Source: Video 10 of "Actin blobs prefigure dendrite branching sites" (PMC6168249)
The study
The authors image F-actin in class IV dendritic arborization neurons of living, intact Drosophila larvae, and test how changing actin regulation affects F-actin and the dendrites.

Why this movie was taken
It compares F-actin over time in three genotypes: control (lacZ-RNAi); neurons expressing G15S, an actin variant that makes F-actin more stable and resists cofilin binding; and neurons with RNAi against tsr, the fly cofilin, which severs F-actin. Green is LifeAct, an F-actin probe driven by ppk-GAL4; the separate membrane marker for dendrites (CD4-tdTomato) does not appear in the frames seen. Larvae are early third instar (about 72 h after egg laying). The first and last frames show different fields, so the genotypes probably play one after another, likely in the order control, G15S, tsr-RNAi, with the clock restarting each time; this is not confirmed. Each recording is about 10 min, probably about 20 s per frame. The printed clock is in minutes; the red bar's length is not stated.

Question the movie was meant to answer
How does the LifeAct signal in the dendrites behave over 10 min in each genotype, and does it differ between them?

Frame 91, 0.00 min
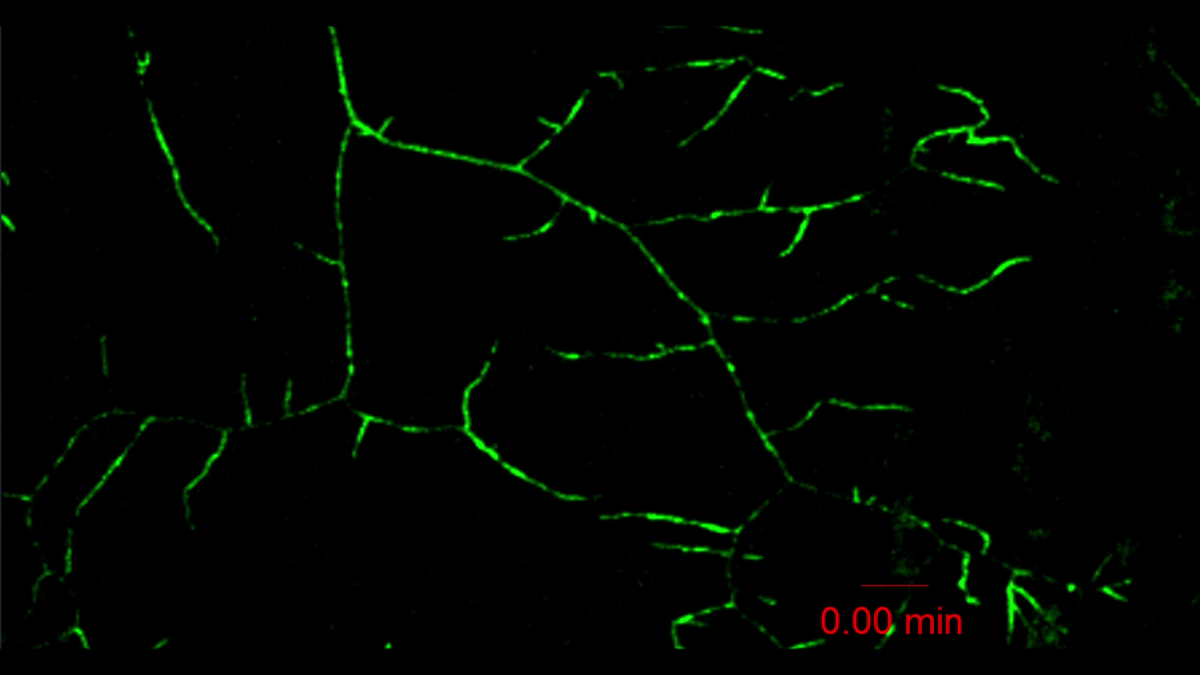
A class IV dendritic arborization neuron spreads its dendrites in a nearly flat layer beneath the larval epidermis, where they detect noxious stimuli. Microtubules support the main branches, while F-actin is known to run along the arbor and to drive the growth and retraction of fine terminals. Because filaments constantly assemble and are severed by cofilin (Tsr), a dendrite's local F-actin content can change within minutes. The experiment tests that turnover by making filaments resist cofilin (G15S) or by depleting cofilin itself, and comparing both with control neurons. A title card reading "Control" runs directly into this field, so this is the control neuron, which the background gives as lacZ-RNAi.

At the start, the neuron holds its F-actin unevenly. LifeAct, which reports filament content, runs almost continuously along the thicker branch but breaks into bright stretches separated by dim gaps on many side branches. Some branch points and short side twigs are also rich in F-actin, perhaps marking sites where filaments are being nucleated or stabilised. The gaps probably lie in continuous dendrite that is poor in F-actin, since the bright pieces line up along single paths; without the membrane marker, thin calibre or a dip out of focus could also dim them. One frame cannot show whether these enriched stretches are stable, moving or turning over.

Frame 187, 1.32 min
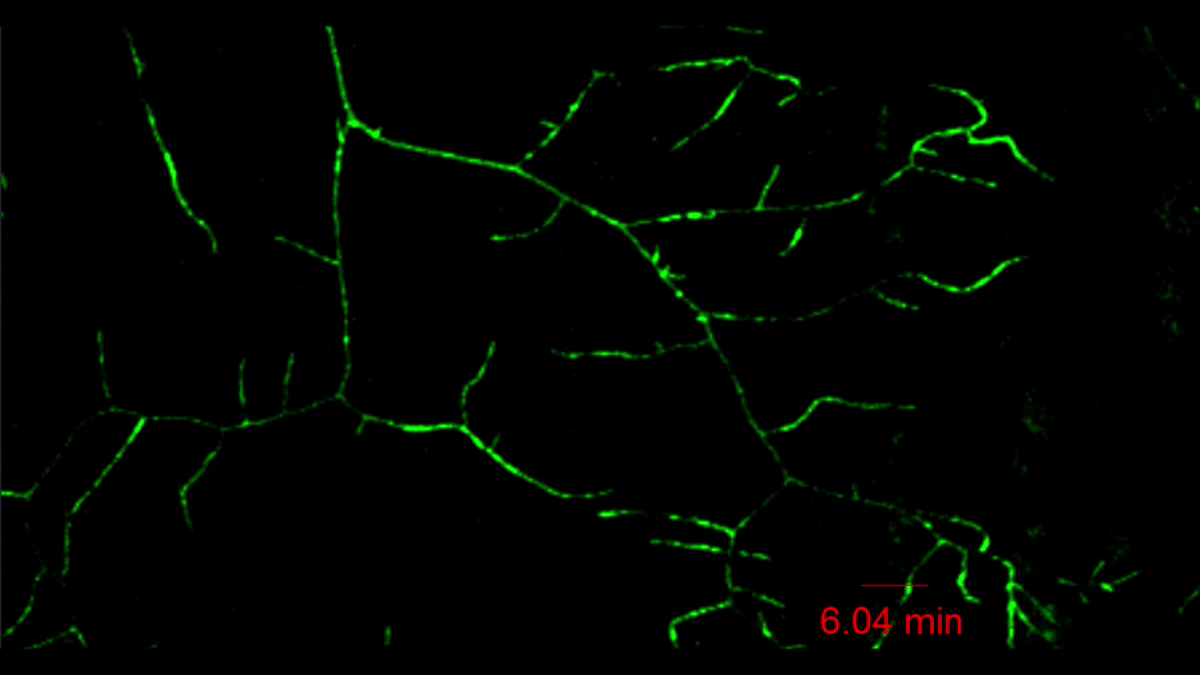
Over the first 6 min by the printed clock, the control neuron keeps its branch layout but redistributes F-actin along it. By 5 min, only about 65% of its initially most F-actin-rich sites still hold at least half of their share of the LifeAct signal. That fits filaments being assembled and lost locally within minutes. In the lower arbor, one connecting branch roughly doubles its LifeAct by about 3 min and holds it, while the neighbouring twig falls to less than half within about 1.5 min. A dim link in a side branch fills by about 2 min, then partly breaks up again, supporting the idea that such gaps lie within continuous dendrite.

The neuron also remodels fine protrusions, and F-actin arrives at the site first. A rich spot stands on the main branch by about 0.8 min, creeps along it by little more than a branch width, and sends out a bump at 2.6 min that is a spike by 3.0 min. A second spot just behind it puts out a spike on the opposite side at about 4.9 min. In other class IV recordings, F-actin puncta likewise form at, or move to, a site before a branch grows there (PMC12516318). Meanwhile a small spur nearer the arbor's base disappears by about 2.6 min. Without the membrane marker, signal loss cannot be equated with retraction, and LifeAct alone cannot say whether the creeping spot is carried or grows at one edge while shrinking at the other.

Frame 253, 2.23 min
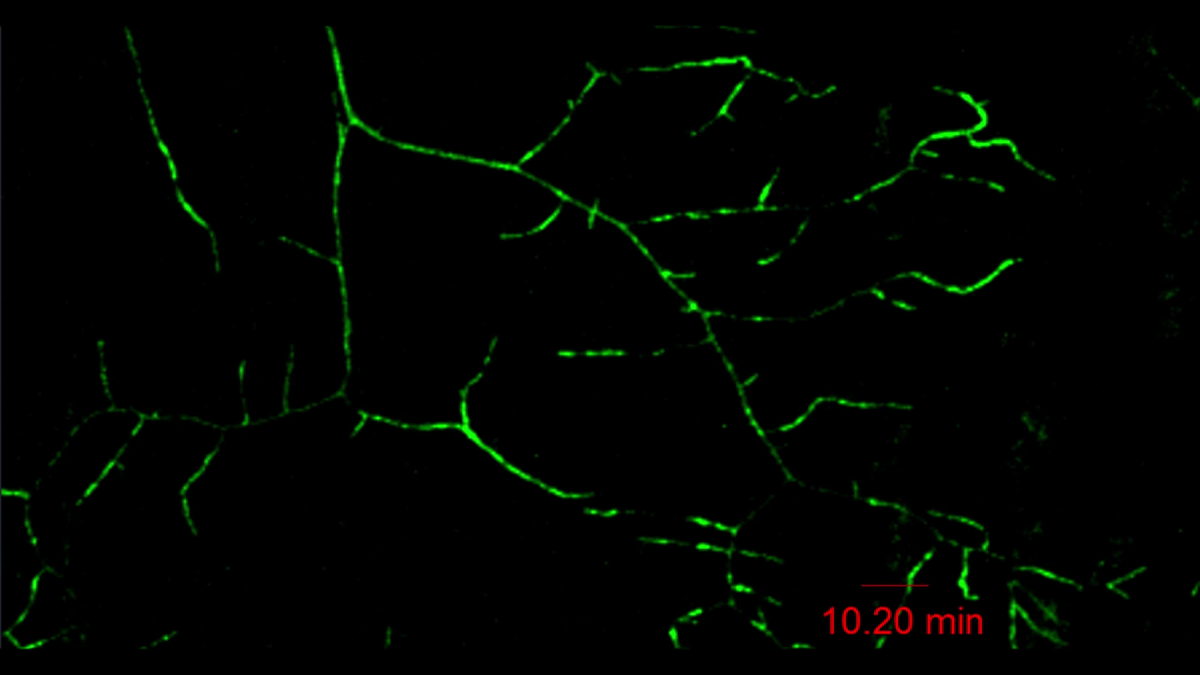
The control neuron keeps redistributing F-actin until 10.20 min, with no sign of settling, while its main branch layout holds. In the lower arbor, the thin link below the main branch's fork fades late, leaving faint specks by 10 min, while the other branch from that fork gains a bright stretch. One side branch of the main dendrite empties almost completely at its base, while the F-actin-rich rod in its outer part brightens. Such local changes of opposite sign argue against bleaching or a focus drift across the field, and fit filament assembly and loss, though transport could contribute. In the upper arbor, a gap in one side branch fills by about 9.4 min, again suggesting continuous dendrite.

The neuron also keeps making and losing protrusions. The earlier pair of spikes is reduced to one by about 7.2 min, and the survivor lengthens and persists. New ones appear at three sites: lower on the main branch, where an F-actin-rich spot sprouts a spike at about 7.9 min; on a hanging twig in the upper arbor at about 8.3 min; and nearer the arbor's base, where a spot intensifies at 8.7 min and extends on both sides of the branch by 9.4 min. The last is close to where a spur was lost in the first 3 min, so such a site can probably be used again. The F-actin enrichment before outgrowth suggests that polymerisation drives these protrusions. This is the baseline for actin behaviour with cofilin present.

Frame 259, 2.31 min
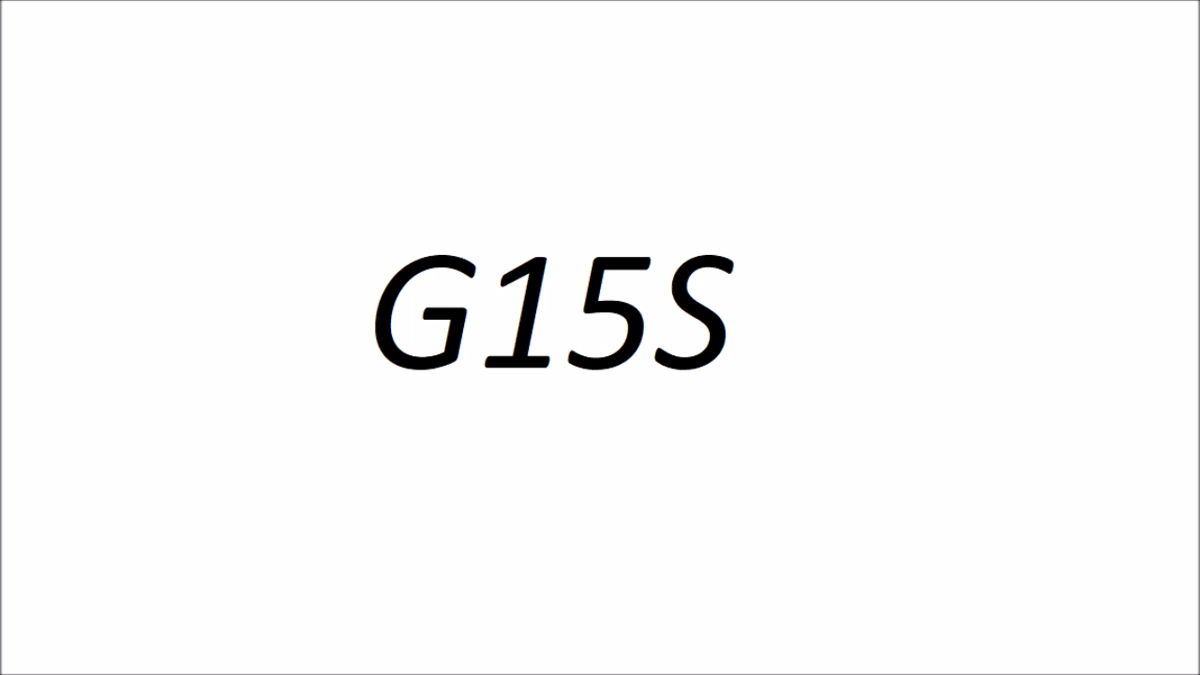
No new biology is visible here: the control neuron's recording ended at 10.20 min on the printed clock, with its F-actin still unevenly spread along the arbor, and a title card now introduces neurons expressing G15S actin.

G15S actin probably joins filaments alongside the neuron's own actin, giving mixed filaments that bind cofilin less well and are severed less often. If severing drives the local LifeAct losses seen in the control, G15S dendrites should hold their F-actin-rich stretches longer, fade and refill less over 10 min, and perhaps send out fewer new spikes. If the signal mainly reflects moving filaments or new assembly, it could stay just as changeable. Brightness alone would be a weak test, because expression level affects it and because LifeAct competes with cofilin for an overlapping site on the filament (PMC7717565); persistence at fixed sites is more telling.

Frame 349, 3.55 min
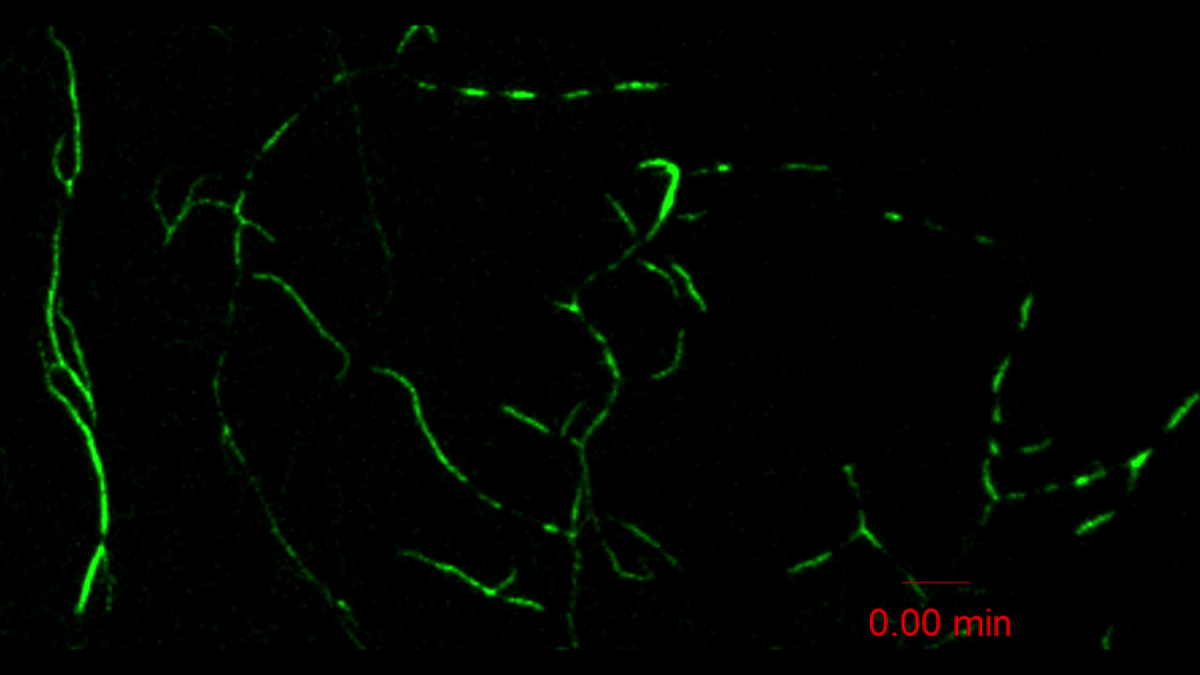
The next neuron, which presumably expresses G15S since it follows that title card, begins its recording at 0.00 min on the printed clock. Its F-actin is already concentrated in discrete stretches, so making filaments resist cofilin does not spread F-actin evenly along the arbor. Several branches carry short F-actin-rich rods in single file with dim gaps between, probably along continuous dendrite. One thick strand is nearly continuous, and a hooked segment and several branch points are especially rich.

Many side twigs look detached from their parent branch, probably because their bases hold little F-actin. Stabilised filaments could accumulate in such stretches while the gaps stay poor, but the first neuron was patchy too, so this one frame can't assign the pattern to G15S. Because this is a different field, differences in brightness or branching from that neuron are not changes over time. The useful test is whether these rods and gaps keep their positions over the next 10 min.

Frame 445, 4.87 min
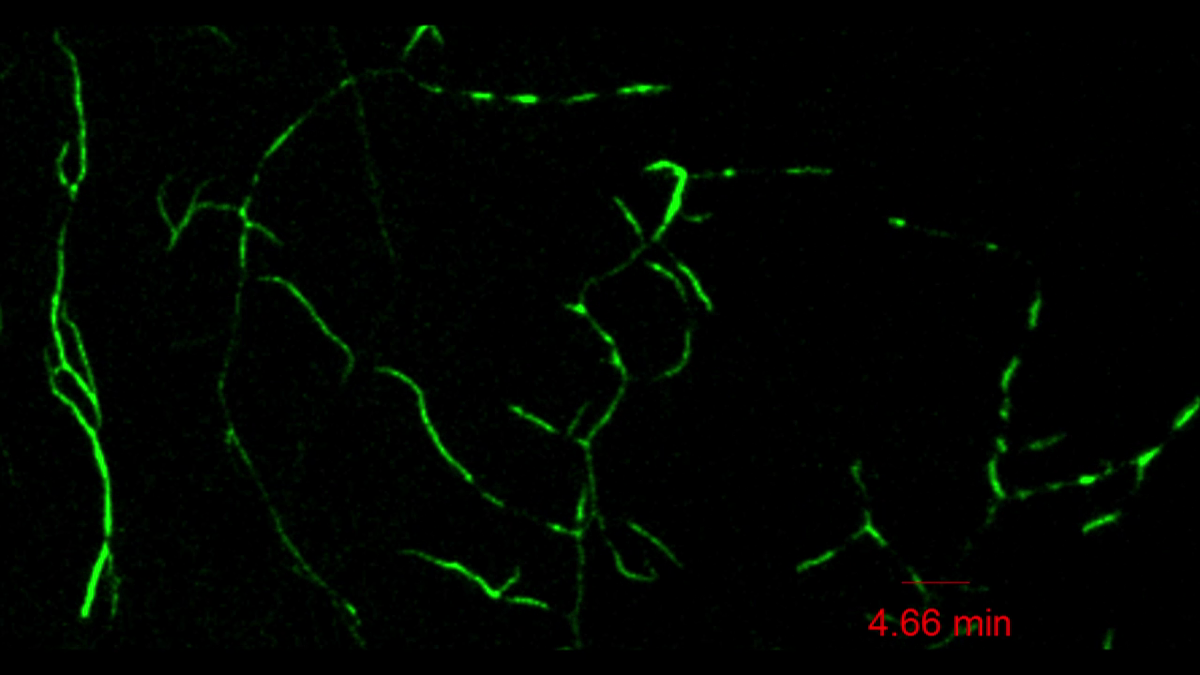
The G15S neuron keeps its F-actin almost exactly where it was for 4.66 min by the printed clock. The single-file rods along the upper branch keep their order, spacing and dim gaps, and the hooked segment, rich branch points and seemingly detached twigs all persist. At about 5 min, 97% of its initially richest sites still hold at least half of their share of the LifeAct signal, against about 65% in the control. The small shift is shared by the whole arbor, so it is not F-actin transport. The control had filled gaps, dimmed twigs and grown two spikes within 6 min, so this neuron is clearly quieter.

That fits filaments being severed less when they resist cofilin, leaving enriched stretches in place and perhaps freeing less actin for assembly elsewhere. The persistent gaps also suggest that little F-actin spreads or assembles into them. The whole field, background included, brightens gradually by about 20%, so weak pieces that look stronger now are not evidence of local assembly. Steady LifeAct does not prove that subunits have stopped exchanging, and this is one neuron per genotype.

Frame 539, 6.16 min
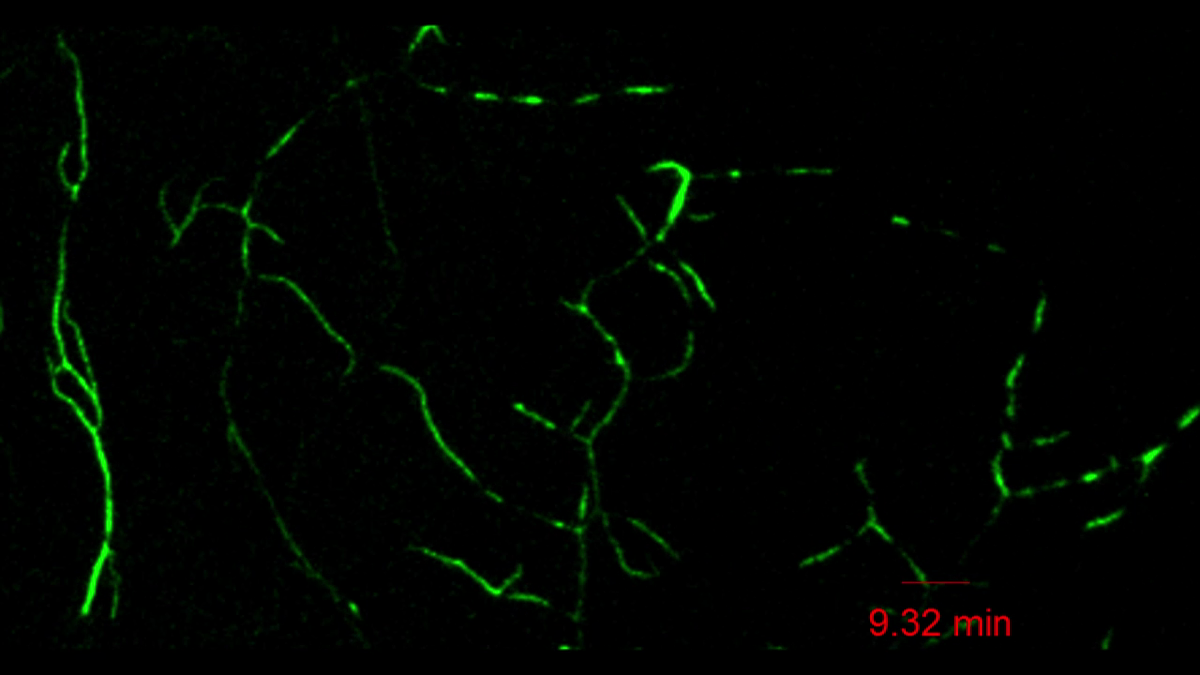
The G15S neuron holds its F-actin pattern through 9.32 min, so nearly a full recording passes without the redistribution seen in the control. The rods along the upper branch keep their order and the dim gaps between them, and neither the rods nor the hooked segment travel along the dendrite. The detached-looking twigs do not disappear. The base of one curved twig comes in and out of view, visible at 5.6 min, lost at about 7 min and visible again by 9.1 min, so this twig is probably joined to its parent by dendrite that holds very little F-actin. This strengthens the case that the rich stretches are long-lived, as expected if cofilin severs the filaments less, and it argues against steady filament transport.

The lasting changes are small. In the lower outer arbor, the thin process leaving a three-way branch point becomes more continuous by about 6 min, so a little assembly may continue. The thin link feeding the upper branch falls to roughly half. The whole field dims by about 14% in one step near 5.6 min, which accounts for the fading of other weak stretches but not for all of this loss. Reduced severing could also limit the recycled actin available for new protrusions, but the tsr-RNAi neuron is needed to test whether losing cofilin itself has the same effect.

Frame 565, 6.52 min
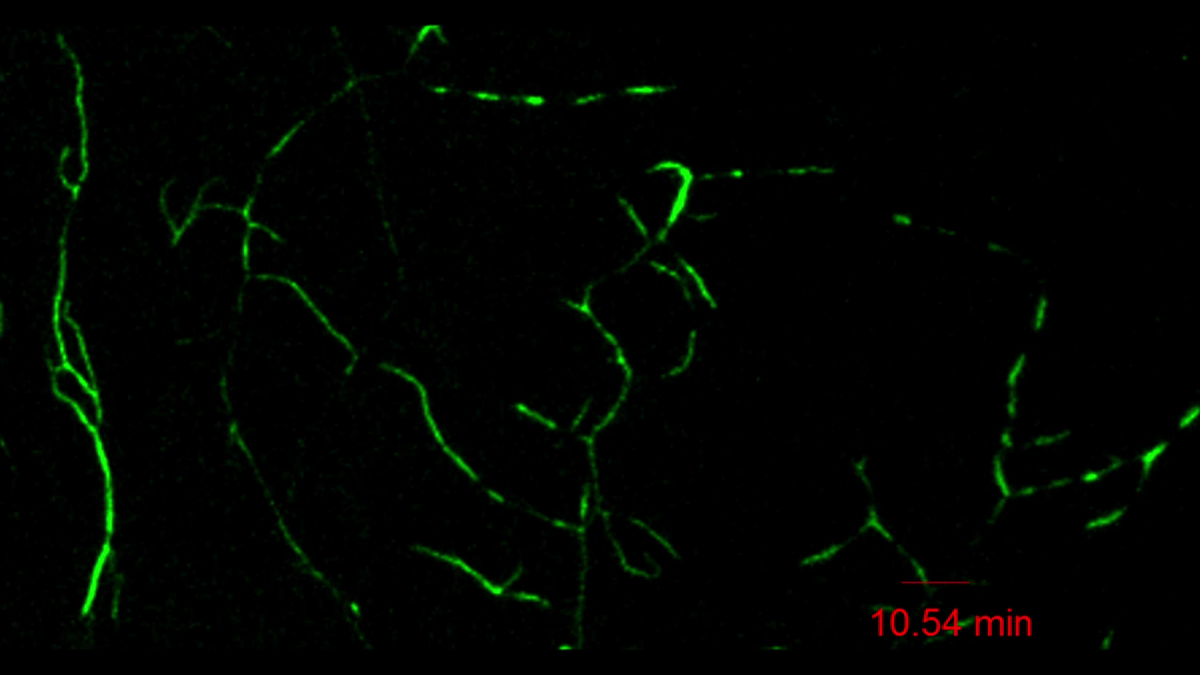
The G15S neuron keeps its F-actin in place to 10.54 min, so its pattern has now lasted slightly longer than the whole control recording. The rods still sit in the same order with the same gaps, the hooked segment stays rich, and no new spike cluster forms. At about 10 min, some 90% of its initially richest sites still hold at least half of their share of LifeAct, against about 60% in the control. This supports long-lived filament stretches, as expected if cofilin severs them less.

Change is confined to weak, thin parts of the arbor. The faint base of one curved twig drops out of view again, as it did earlier before returning, so this is probably a signal near the detection limit and not a lasting loss of F-actin. The thin process below the outer three-way branch point remains, though a short gap shows in it at the end, and the link to the rods stays faint. Small focus shifts could explain these, but so could a little residual turnover, since G15S presumably mixes with normal actin.

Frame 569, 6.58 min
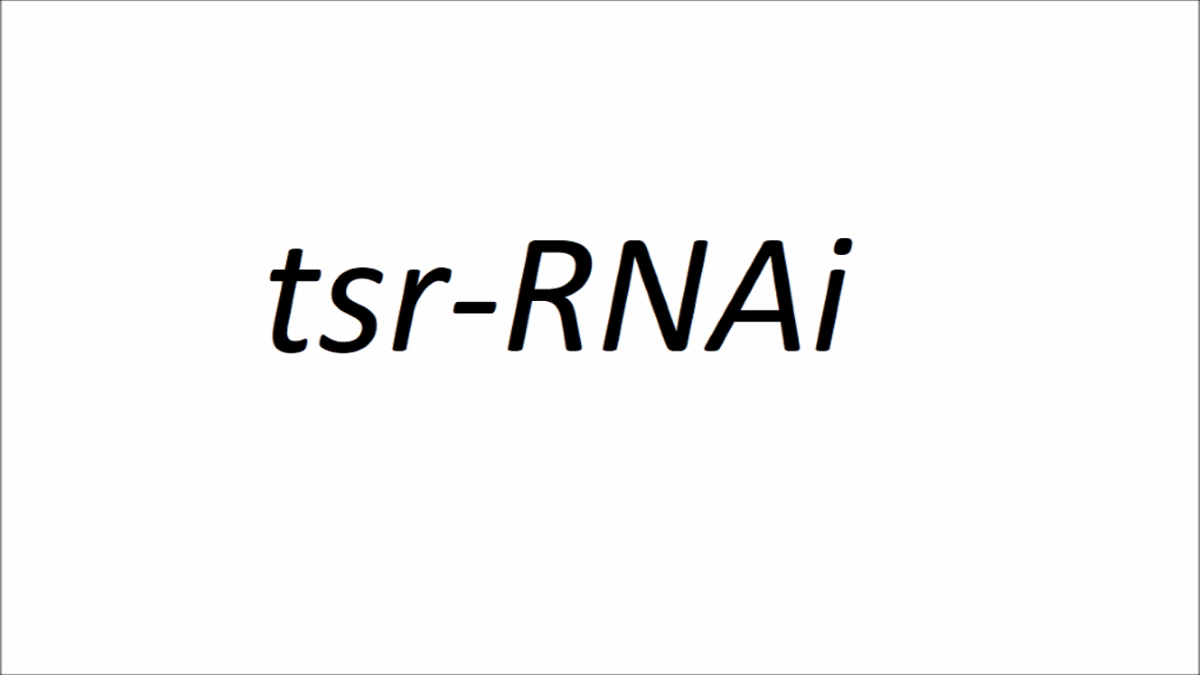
No new biology is visible here: the G15S recording has ended after 10.54 min with its F-actin pattern largely in place, and a title card introduces neurons with tsr-RNAi. The three cards run Control, G15S, tsr-RNAi, so the expected order is confirmed.

This third genotype separates two explanations for the quiet G15S neuron. G15S alters actin itself, so it could steady filaments without involving cofilin, whereas tsr-RNAi leaves actin normal and lowers the severing protein. If reduced severing is the cause, F-actin-rich stretches should again stay put, with few gaps filling and few new spikes. If F-actin still redistributes as in the control, either enough cofilin survives the knockdown or G15S acts partly through filament stability alone. Less cofilin could also leave more filament sites open to LifeAct, so persistence remains a better test than brightness.

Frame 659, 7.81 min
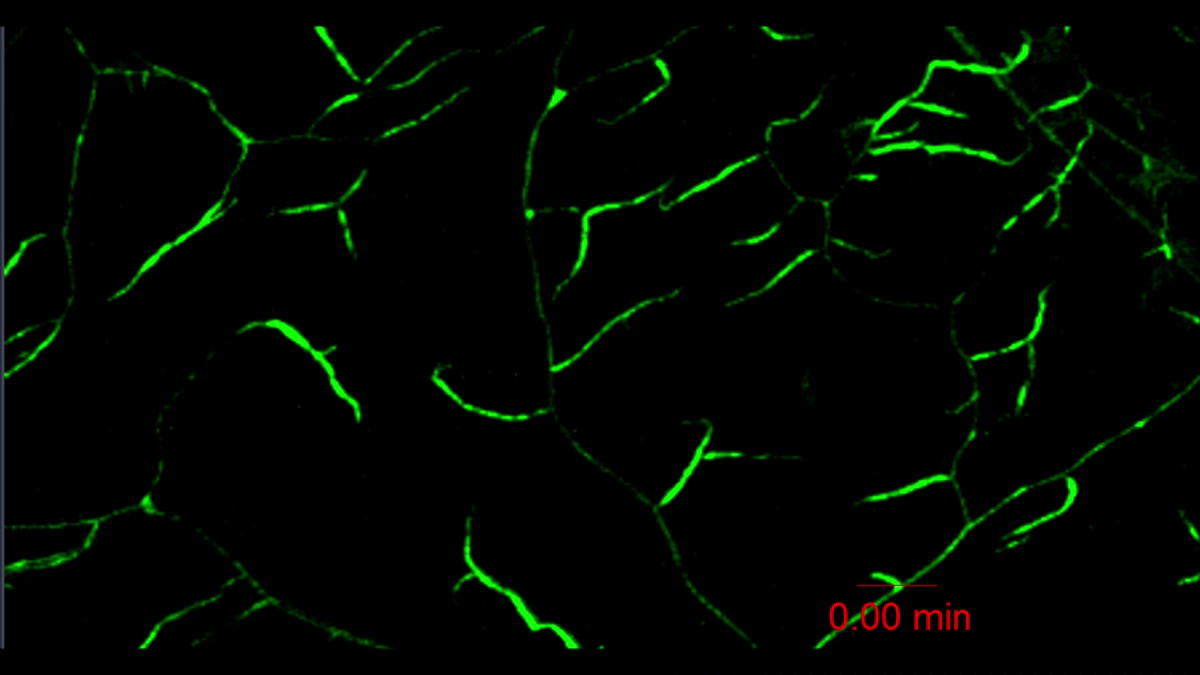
The neuron now shown, presumably expressing tsr-RNAi, starts its recording at 0.00 min with F-actin sorted sharply between branches. Many side branches hold long, thick, nearly continuous F-actin-rich stretches, while the longer dendrites that carry them show only a thin, weak LifeAct line. Several stretches begin abruptly at the branch point, so side branches seem to accumulate filaments that their parent dendrites don't. Lower severing could let filaments build up this way, although F-actin is often richer in terminal branches of normal neurons too.

The three-armed piece and some curved segments look detached, probably because F-actin-poor dendrite links them to the arbor. The patchiness resembles the G15S neuron, but this neuron's rich stretches look longer and less broken into rods, which may reflect the field chosen. One frame says nothing about turnover. If cofilin loss slows it, these stretches and their sharp boundaries should stay put, and the short spikes along the upper outer branch should change little.

